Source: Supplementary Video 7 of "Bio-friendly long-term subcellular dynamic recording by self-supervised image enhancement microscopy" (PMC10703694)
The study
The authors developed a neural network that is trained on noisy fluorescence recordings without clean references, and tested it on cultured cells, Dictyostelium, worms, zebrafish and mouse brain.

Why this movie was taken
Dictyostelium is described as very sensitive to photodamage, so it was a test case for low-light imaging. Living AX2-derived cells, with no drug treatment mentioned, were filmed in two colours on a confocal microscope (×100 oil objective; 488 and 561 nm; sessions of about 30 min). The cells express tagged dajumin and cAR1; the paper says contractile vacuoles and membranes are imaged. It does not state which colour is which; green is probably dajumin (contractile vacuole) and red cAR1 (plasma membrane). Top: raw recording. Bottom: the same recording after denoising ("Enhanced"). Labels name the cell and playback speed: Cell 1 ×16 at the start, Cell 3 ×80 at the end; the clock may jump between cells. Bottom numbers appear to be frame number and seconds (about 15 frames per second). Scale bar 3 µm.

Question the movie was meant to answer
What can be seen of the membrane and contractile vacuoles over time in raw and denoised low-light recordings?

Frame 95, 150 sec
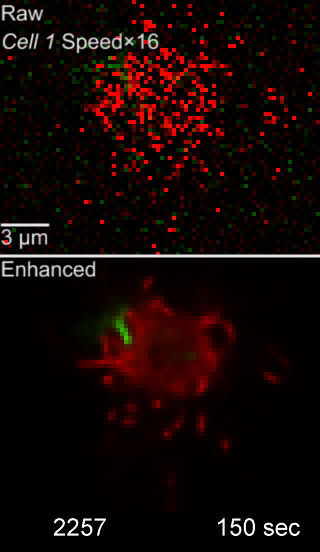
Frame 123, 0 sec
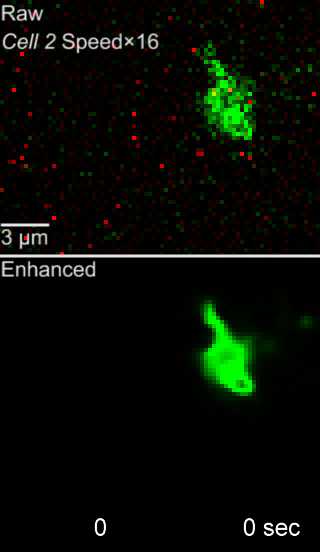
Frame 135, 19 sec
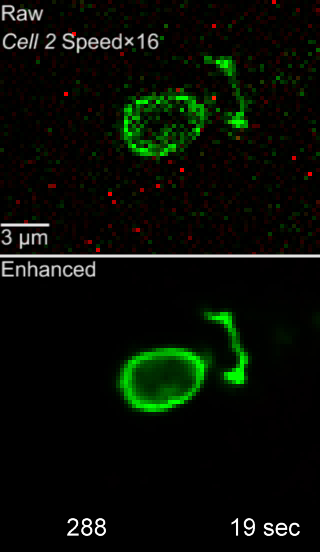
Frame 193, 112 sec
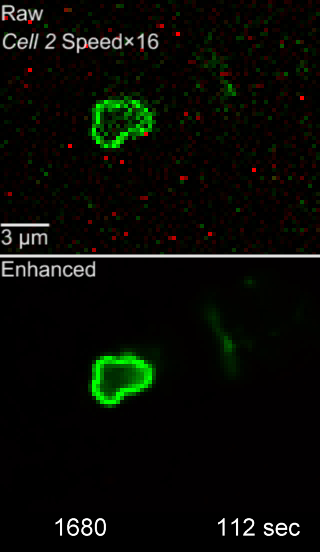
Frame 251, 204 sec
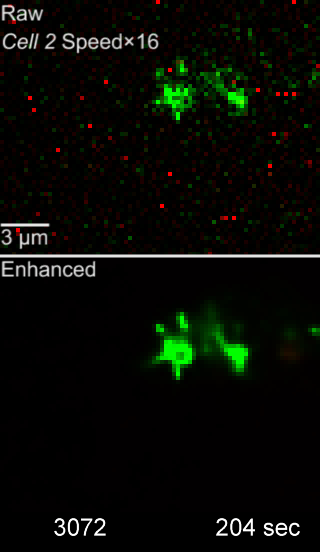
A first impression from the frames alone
The bladder travels away from its parent tubule and is then drawn back as it crumples. Seen: from about 19 to 80 s the bladder's far edge moves outward by roughly 4 µm. It keeps advancing after 36 s, while the section is already shortening. From about 80 to 164 s the bladder returns by roughly 6 µm (about 0.07 µm/s, my estimate from the contact sheets) and ends as a compact store beside the tubule. The tubule stays within about 0.5 µm of its place, so stage drift or whole-field motion does not explain this. The notes treat the shrinkage as deflation or focus drift and do not mention the excursion. Known: contractile vacuole membrane associates with cytoskeletal tracks and myosin motors. Inference: filling may push the bladder out, and an out-of-plane membrane neck or a motor may reel it back, so return and deflation could be one process: membrane pulled home through a tether while water leaks or is squeezed out. Cytoplasmic flow or cell crawling around an anchored tubule is an alternative, because the cell edge cannot be seen.

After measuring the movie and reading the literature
A water-collecting vacuole travels out, then back
In one of the three amoebae in this movie, a water-collecting vacuole moved almost 10 micrometres from its source membrane in about 80 seconds and came back before crumpling; what moved it cannot be told from this recording.

Dictyostelium collects excess water in a network of tubules that swells into a bladder and empties at the cell surface. In Cell 2, one of three cells in this movie, a bladder appears beside a bright mass of tubule at about 6 s, fills, and travels. Its centre is 4.4 um from the tubule at 16 s, 9.8 um at 83 s and 4.0 um at 163 s. Both its near and far edges go out and return, the noisy raw panel gives the same path as the denoised one, and the tubule stays within about half a micrometre. The first reader saw a real movement. It is one event in one cell; the other two cells show no such round trip.

What moved the bladder is untested. Cell 2 has no visible membrane marker, no transmitted light and no z series. The proposed link between return and deflation is not supported: most of the section area is lost on the outward leg, crumpling comes late in the return, and return speed does not follow area loss (r = -0.08). The proposed neck is not resolved; light in the gap is above its flanks on average, but the middle of the gap is barely so. The tubule dims while the bladder is far and again when it is near, so focus or height changed, and area here is not volume.

I favour, at about 0.4, extension and retraction of a thin part of the cell that holds the bladder. Light beyond its far side is at background, unlike the region taken as cell body, and elsewhere bladders are seen at or beyond the cell end. One observation I had used for it failed: the outward tails arise briefly near the end of the return and are absent during most of it, so they do not show a far-end anchor. A cell outline in the averaged red channel was a display artefact.

The paper prints this event as Fig. 6d and calls it expansion and contraction, without measuring travel. The nearest paper opened follows the same marker through filling and expulsion and reports size and duration; movement of the whole organelle to the cell rear is also known. Left as new is a measured round trip of one bladder. Older studies of bladder dynamics could not be opened. Filming the same event in three dimensions with a plasma membrane marker would separate retraction of a lobe from retrieval through a neck.

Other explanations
1. First reader's tether or motor reeling the bladder home, coupled to deflation: about 0.15. For: smooth return; mean raw light in the gap is above its flanks (5.0-6.0 versus 3.1-3.7, 70-129 s). Against: resolved along the line, mid-gap is only about 3-6 versus flanks 2-4, with errors near 1, so no neck is shown; return speed does not follow area loss. A motor without a visible neck is not tested.
2. Pressure or cytoplasmic flow carrying a free bladder inside an unmoving cell: about 0.2. For: the far edge moves first while filling, near edge still until 29 s. Against: background-level light beyond the far side.
3. A tilted stationary structure crossed at different heights: about 0.15. For: tubule dims and recovers, near end blurred at 35-75 s. Against: smooth path, sharp rim, 5.8 um return.
4. Whole cell moving around a substrate-fixed tubule: about 0.08. Against: the haze right of the tubule moves about 1 um only.
5. Stage drift or denoising artefact: under 0.02; fixed tubule and raw tracking.

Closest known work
Nearest opened: PMC7262877 (Copine A; passages). Same marker and fill-and-expel cycle, filmed every 2.2 s; a bladder can fill and expel in 40-70 s, with mean persistence 101-118 s in wild-type. Differs: duration and diameter only; no displacement in the passages read. Left as new: the measured path of one bladder away from and back to its tubule.
PMC9344532 (review; passages): the vacuole redistributes to the rear of migrating cells, reported even without actin filaments or microtubules; kiss-and-run discharge. Differs: not one bladder's return trip.
PMC1513554 (passages): dajumin-GFP bladder forms irregular ventricles and ducts, like the crumpled stage; no excursion in passages read.
PMC5012570 (passages): gives 2-4 um as maximal bladder diameter; this section is about 7 um long.
PMC4632591 (abstract only): bleb retraction model.
Essid 2012 and Zhu and Clarke 1992 could not be opened; Gerisch 2002 and Heuser 1993 seen only as citations. Bladder travel may be described there.

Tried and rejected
- Outward tails as proof of a far-end anchor: measured and withdrawn.
- Cell outline in the averaged enhanced red channel: blue contours match and follow faint green, raw red shows no silhouette; display or processing artefact.
- Left edge of the haze as a cell edge: 11.75-12.5 um at the lowest threshold, but dominated by the tubule's own halo; not used.
- First gap measurement took the white divider for the tubule at 70-129 s; redone.
- First tail measurement caught the label; redone.
- Area dips near 43 and 61 s: ring not filled by segmentation.
- Starting and 163 s distances in my first draft (4.3, 4.2 um) corrected to 4.4 and 4.0 um.

